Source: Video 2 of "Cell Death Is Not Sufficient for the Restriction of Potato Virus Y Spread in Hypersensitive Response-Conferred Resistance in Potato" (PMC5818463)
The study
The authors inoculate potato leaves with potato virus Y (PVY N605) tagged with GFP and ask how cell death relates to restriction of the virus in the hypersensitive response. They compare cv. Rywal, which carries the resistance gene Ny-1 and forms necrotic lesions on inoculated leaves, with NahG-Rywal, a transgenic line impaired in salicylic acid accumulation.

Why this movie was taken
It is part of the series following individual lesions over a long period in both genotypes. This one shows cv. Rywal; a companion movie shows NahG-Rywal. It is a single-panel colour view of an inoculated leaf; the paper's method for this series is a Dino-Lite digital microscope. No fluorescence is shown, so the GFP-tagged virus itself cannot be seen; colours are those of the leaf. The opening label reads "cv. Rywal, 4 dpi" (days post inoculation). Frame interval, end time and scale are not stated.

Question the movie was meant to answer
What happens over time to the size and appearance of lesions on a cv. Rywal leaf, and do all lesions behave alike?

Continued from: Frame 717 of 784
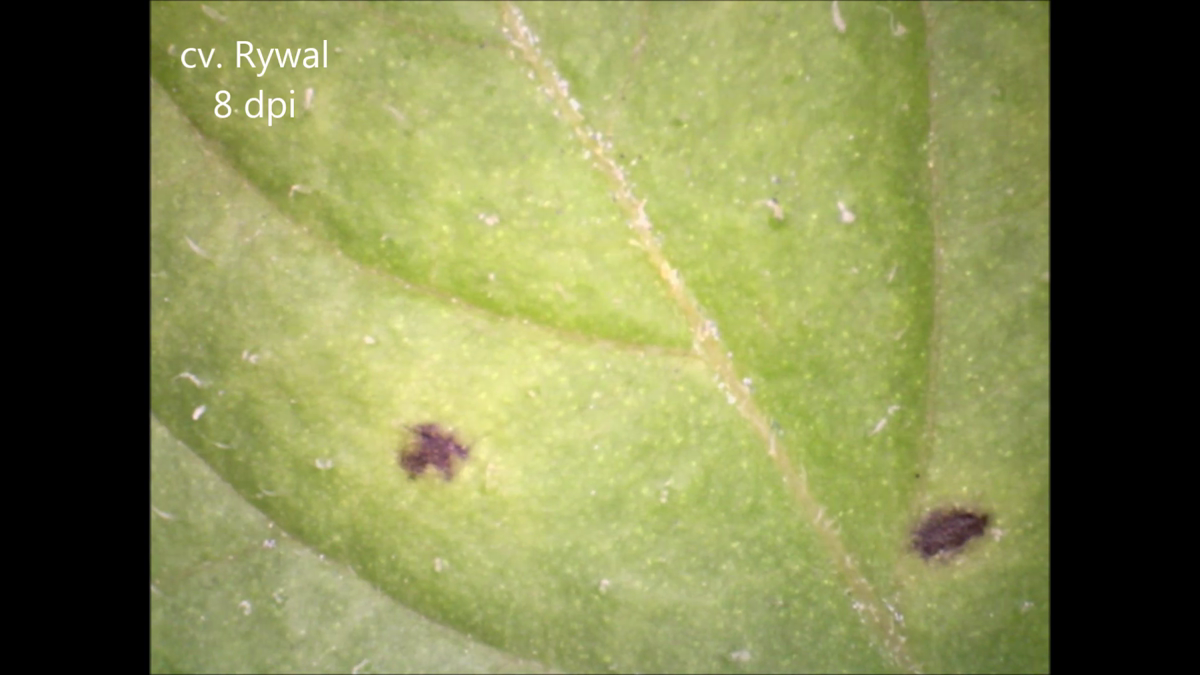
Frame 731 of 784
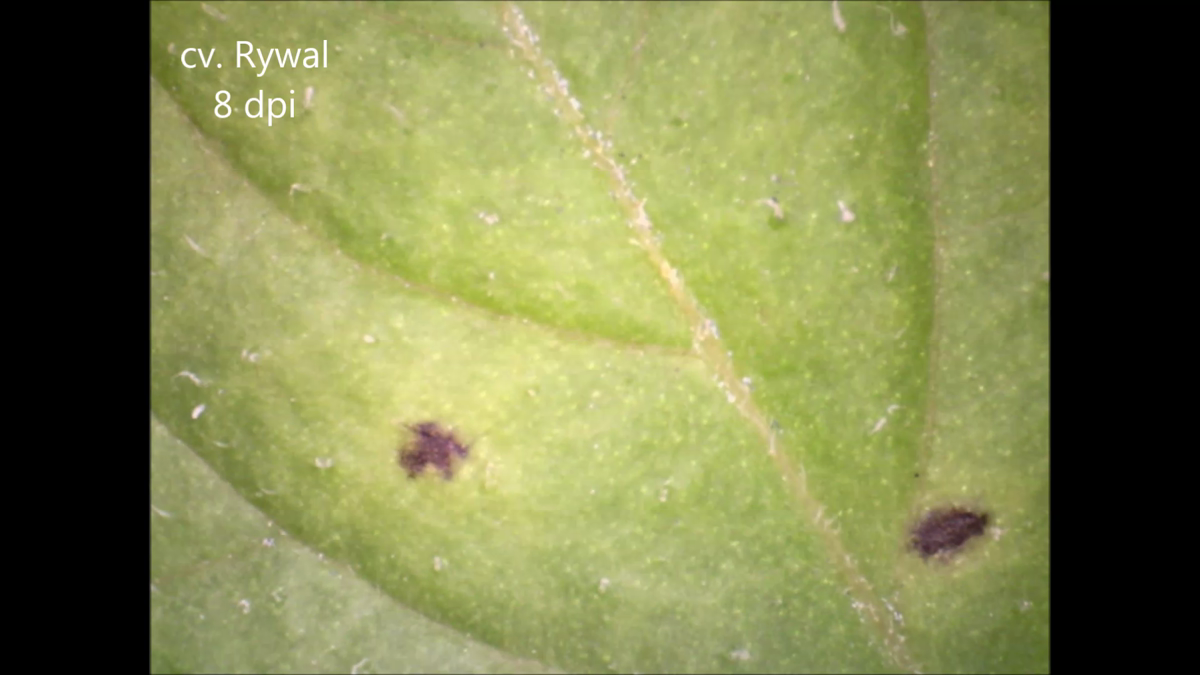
Both lesions still recruit cells, in about two hours at 8 minutes per frame. Under steady light and with the leaf almost still, the lesion across the main vein keeps its lobes, notch and spurs, while its upper cap and the tissue between its lobes darken further. Its dark area rises by about four per cent, and that of the longer lesion, which still ends beside the same hair, by about three per cent. These are small steps, but little drift or lighting change is present to mimic them.

The upper fringe of the lobed lesion thus continues the darkening of the morning, as expected if cells that browned first are still oxidising phenolics or collapsing. The narrow yellowish rim around the longer lesion is not consumed in this time, so stressed mesophyll can stay uncollapsed beside dead tissue for hours. The tiny speck by the side vein neither grows nor fades. No new lesion appears between the veins, and whether the rim cells contain virus remains unseen.

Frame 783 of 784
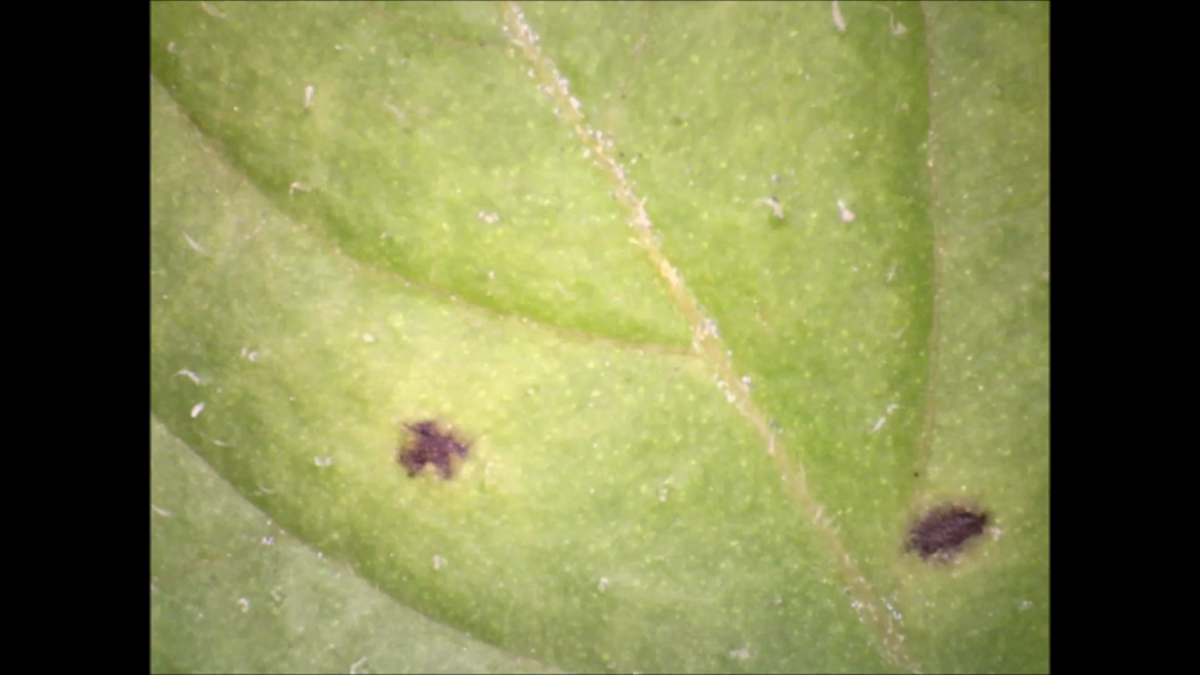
Cell death creeps forward at both lesions through these last roughly seven hours (at 8 minutes per frame) and slows toward the end, as on earlier days. The longer lesion's vein-facing end extends a little and its flanks become fuller and browner against an almost motionless leaf, for a gain of about seven per cent. A few rim cells that had stayed uncollapsed are probably now browning, though browning compounds leaking from dead tissue could mimic this. The lobed lesion keeps its notch and spurs and gains about five per cent, mostly by darkening within its border.

From 4 to 8 dpi neither lesion stopped. The longer one ends with about eight times its first dark area and the other with about thirteen times. Each day's gain in area was roughly steady at the first lesion and rose at the second, so their fronts advanced at a fairly even pace, broken by quiet evenings. One became compact with a yellowish rim, the other grew through an uneven, browning border. The far-side lesions left view, so their fate is unknown. Spread stayed local, as in a hypersensitive response, but persistent growth gives no sign of arrest, and virus beyond the margins cannot be seen.

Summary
In Ny-1 potato, recognition of PVY triggers a hypersensitive response: salicylic acid signalling and defence gene expression accompany death of infected cells, which brown, probably as phenolics oxidise. At 4 dpi, two small necrotic patches lay on either side of the main vein. Both grew throughout. A lesion on the far side emerged during the first night (frames 95 to 151), and a smaller one there was already at the edge of view. At about 8 minutes per frame (inferred from a 16 h/8 h light cycle), the movie covers roughly 4.5 days and ends at 8 dpi. At unchanged magnification, the lesion nearer the main vein ends with about eight times its first dark area (nearly three times as long), and the one across the vein with about thirteen times (three and a half times as long). Daily area gains did not shrink, so arrest was not shown. In earlier work with another PVY strain, Rywal lesions were fully developed by 6 dpi and then unchanged, with virus detected in lesions but not around them (PMC3935562); here the two lesions grew roughly three- and fourfold in area after 6 dpi began.

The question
Lesions enlarge, darken and fill in over days, but do not behave alike. The lesion nearer the main vein elongates early (frames 1 to 263), then broadens into a compact patch with a yellowish rim. The lesion across the vein starts smaller, grows through a lobed, browning fringe, and gains faster late (frames 407, 585, 783). The far-side upper lesion emerges as a diffuse patch, yet its visible part is comparable in size by frame 263. The movie answers clearly that lesions expand, and partly whether they differ: only two are followed throughout, the others leave view after frame 333, and no scale is given. In the companion NahG-Rywal movie, lesions merge and darken along veins, whereas the two followed here stay separate between veins; one leaf of each cannot establish a salicylic acid effect. Virus restriction cannot be judged.

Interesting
1. Growth has a daily rhythm. At both lesions it is slow in the evening and early night, quickens in the last third of each of four nights, and is usually fastest around lights-on (for example frames 135 to 193 and 480 to 530). Clock control of salicylic acid, which peaks near midnight in Arabidopsis (PMC6429127), or light-driven oxidative stress could cause this; dim-light contrast prevents direct day-night comparison, but not comparison within a night. My confidence in the rhythm is moderate to high, in its cause low. Imaging in constant light, with NahG-Rywal, would test it.

2. Mesophyll around both lesions yellows progressively relative to tissue farther away. It may be losing chlorophyll before collapse, or responding to defence signals spreading ahead of death. I am moderately confident, less so for the lobed lesion, where repositioning changed the lighting at frame 335, although the yellowing increased afterwards at constant brightness. Chlorophyll-fluorescence imaging with PVY-GFP would show whether rim cells contain virus.

3. Border tissue browns partially, then darkens over hours (frames 499 to 569, and the upper fringe from 671 to 717). Death may be staged, or pigment may leak from dead neighbours. My confidence is moderate to low. Time-lapse with a viability dye, plus sections for phenolics, would separate these. A tiny speck by the side vein, in contrast, appears at full size between frames 707 and 709 and never grows, so it is more likely debris than a satellite lesion.

